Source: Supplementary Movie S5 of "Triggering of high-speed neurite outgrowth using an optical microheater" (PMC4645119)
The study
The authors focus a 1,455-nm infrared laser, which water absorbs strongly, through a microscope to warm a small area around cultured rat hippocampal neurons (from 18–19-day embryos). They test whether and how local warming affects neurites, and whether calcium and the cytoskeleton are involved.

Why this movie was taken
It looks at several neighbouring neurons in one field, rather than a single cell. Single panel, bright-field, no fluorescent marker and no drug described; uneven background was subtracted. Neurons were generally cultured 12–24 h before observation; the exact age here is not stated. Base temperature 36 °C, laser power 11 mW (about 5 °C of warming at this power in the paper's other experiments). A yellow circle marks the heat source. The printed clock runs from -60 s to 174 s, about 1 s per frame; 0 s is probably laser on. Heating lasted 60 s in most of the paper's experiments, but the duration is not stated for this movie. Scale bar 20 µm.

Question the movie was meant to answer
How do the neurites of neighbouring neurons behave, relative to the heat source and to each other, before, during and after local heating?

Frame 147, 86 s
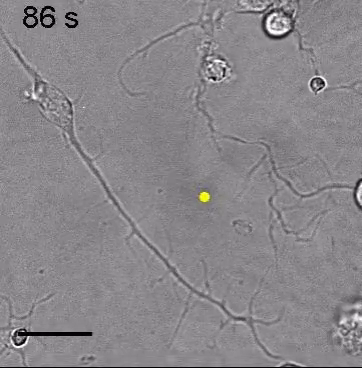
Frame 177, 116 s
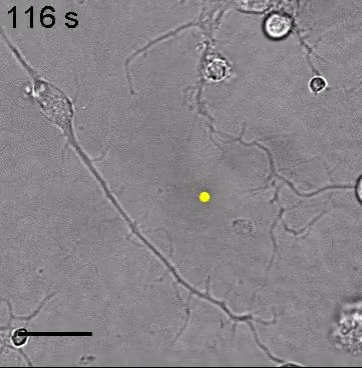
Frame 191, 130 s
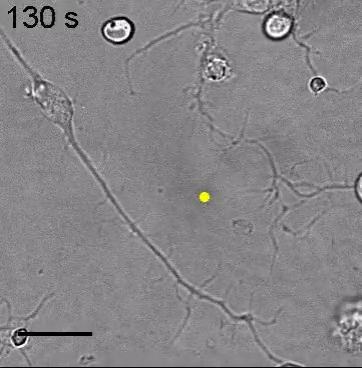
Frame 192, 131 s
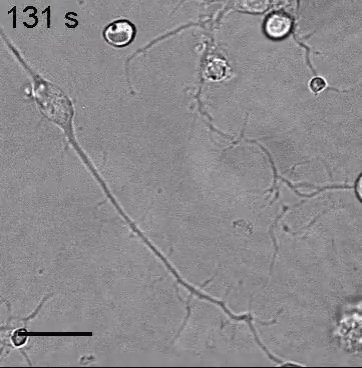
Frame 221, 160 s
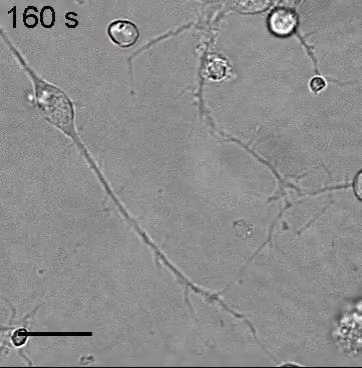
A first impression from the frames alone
Loose bodies drift broadly toward the heat source, and the second stops at about laser-off, suggesting laser-driven convection. A faint, out-of-focus round body appears near the upper edge at 93 s, lies beside the upper neuron at 100 s and sits above the heat source at 107 s. It moves roughly 2-3 µm/s on a path pointing close to the marker and is no longer seen by 113 s. A second cell enters at about 127 s and moves several micrometres by 130 s. It slows around switch-off at 131 s, then barely shifts until 174 s. Established physics allows a heated spot to draw fluid inward along the floor and lift it at the centre. If that happens here, the neurites receive flow, shear and medium exchange as well as heat. Note 9 called the second cell floating but did not link its motion to the laser. Settling onto the substrate just as heating ended is a strong alternative.

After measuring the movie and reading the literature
Laser-heated water carries loose cells toward hot spot
In three movies of neurons warmed locally by an infrared laser, all eight loose bodies that could be followed during heating moved toward the hot spot, one starting at laser-on and one stopping at laser-off, as expected for the convection the authors already report, although a fourth movie did not show clear convergence.

What is missing first. Each movie has one heating cycle and no tracers at known heights, so the timing rests on one stop and one start, and height was never measured. One movie went against the pattern: bodies in the S8 heating panel cross the field without clear convergence. S6 also has a blurred body drifting at about 5 µm/s with the laser off, so other currents exist.

Within those limits the first reader's observation is right. In this movie body 1 travels from about 52 to 9 µm from the marker at about 2.5 µm/s, then brightens, blurs, appears 6-7 µm back and vanishes, a reversal the first reader missed. Body 2 answers the proposed refutation, that it had settled before switch-off. It had not: its lower edge advances 2.3 and 2.6 µm/s in the last two on-laser steps, then 0.8 and 0. Three further fast, blurred bodies cross only during heating; one of them veers to 65° off the marker. No new body arrives in the laser-off frames, where pasted copies were all recovered, though five arrivals alone are weak evidence.

The two wide-field movies repeat it. In S7 a loose cell slides slowly out of the frame for the minute before heating, then about 2 s after laser-on reverses and travels from 47 to 6 µm from the centre, blurs and moves out again. In S6 two bodies come from the left and the top, aimed mostly within 20° of the centre, and blur near it. Altogether 8 of 8 followed laser-on bodies in S5, S6 and S7 moved net inward, and 5 of 5 that came within about 16 µm lost focus there. Seen: inward motion, timing, loss of focus. Inferred: that water rises at the hot spot and that convection is the cause.

The source paper already states that microheating induces convection, plots bead speeds at the same 11 mW, and shows that stronger aspirated flow does not extend neurites. That answers the concern about flow itself, though flow combined with heat was not separated. The figures of these movies show only selected times and none of the transits. Inward, upward and outward circulation carrying beads, and gathering of cells, at laser hot spots is published.

Verdict: real in three movies, best explained by laser-driven convection (about 90%), and ordinary. Left over is a practical note seen in one cell: heating can bring a loose cell near and leave it there.

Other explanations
1) Body 2 settled and stuck by chance at switch-off: about 5% as sole account. For: one body, one switch-off, and it stayed. Against: no slowing before switch-off, and the S7 cell reverses at laser-on. Sticking after the flow ceased is compatible with convection.
2) Background or evaporation flow unrelated to the laser: about 6% as sole account; as an added current it is shown. For: S6 blurred body drifts about 5 µm/s at t 89-113 s, laser off; the S7 cell slides slowly outward before heating; all five S5 bodies have a rightward component; S8 bodies do not converge. Against: S7 reversal at laser-on, and approach from different sides in S6 and S7.
3) Thermophoresis or optical force: about 2% as main cause. Motion extends to 93 µm from the focus, beyond an optical trap; PMC7644619 finds bead thermophoresis pushes away from heat. Not tested here.
4) Stage drift or lensing: excluded, because attached cells and debris stay put in the same frames.
5) Active crawling: excluded by 2-30 µm/s speeds (established knowledge).

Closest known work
PMC4645119 (source; opened): same laser and cells; convection stated and its speed plotted. Not reported: loose cells drawn in, starting at laser-on or stopping at laser-off.
PMC7644619 (opened), nearest outside paper: local laser heating moves beads and Jurkat cells to the hot spot; beads near the substrate go in, are redirected upward, move away, come down and repeat. Same pattern. Differs: carbon-nanotube absorber, 808 nm, ~100-µm chamber, about 1 µm/s.
PMC5662569 (opened): 1.48-µm light absorbed by water drives flow along the substrate to the source, turning upward. Differs: fibre probe, polystyrene beads.
PMC11609584 (opened): heating review; returned passages concern intracellular streaming.
PMC7589520, PMC10471763: listings only, not opened.
LEFT AS NEW: only that unattached cells in these neuron movies ride the known flow.

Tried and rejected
Body 1: first tracker jumped to neurites after f170; replaced, whose own f171 centroid (214,140) is a compromise between the body and a neurite, so f171 was read by eye. Body 2: my earlier '2.42 µm/s complete step' used a clipped frame; withdrawn, lower edge used instead. S7 cell: my earlier 'jitters in place' was wrong; it slides slowly out of frame before heating. Unmasked counts were swamped by the top cell body and neurites; masked count with controls used. First S6/S7 angles used a wrong centre; redone by circle fit. The S7 tracks at f114-120 and f159-163 are an attached cell jittering. The S6 laser-off drift is real. The S8 count is unusable as an off control (11 pre-heating frames). Folder 'other1' not opened by me, not used.

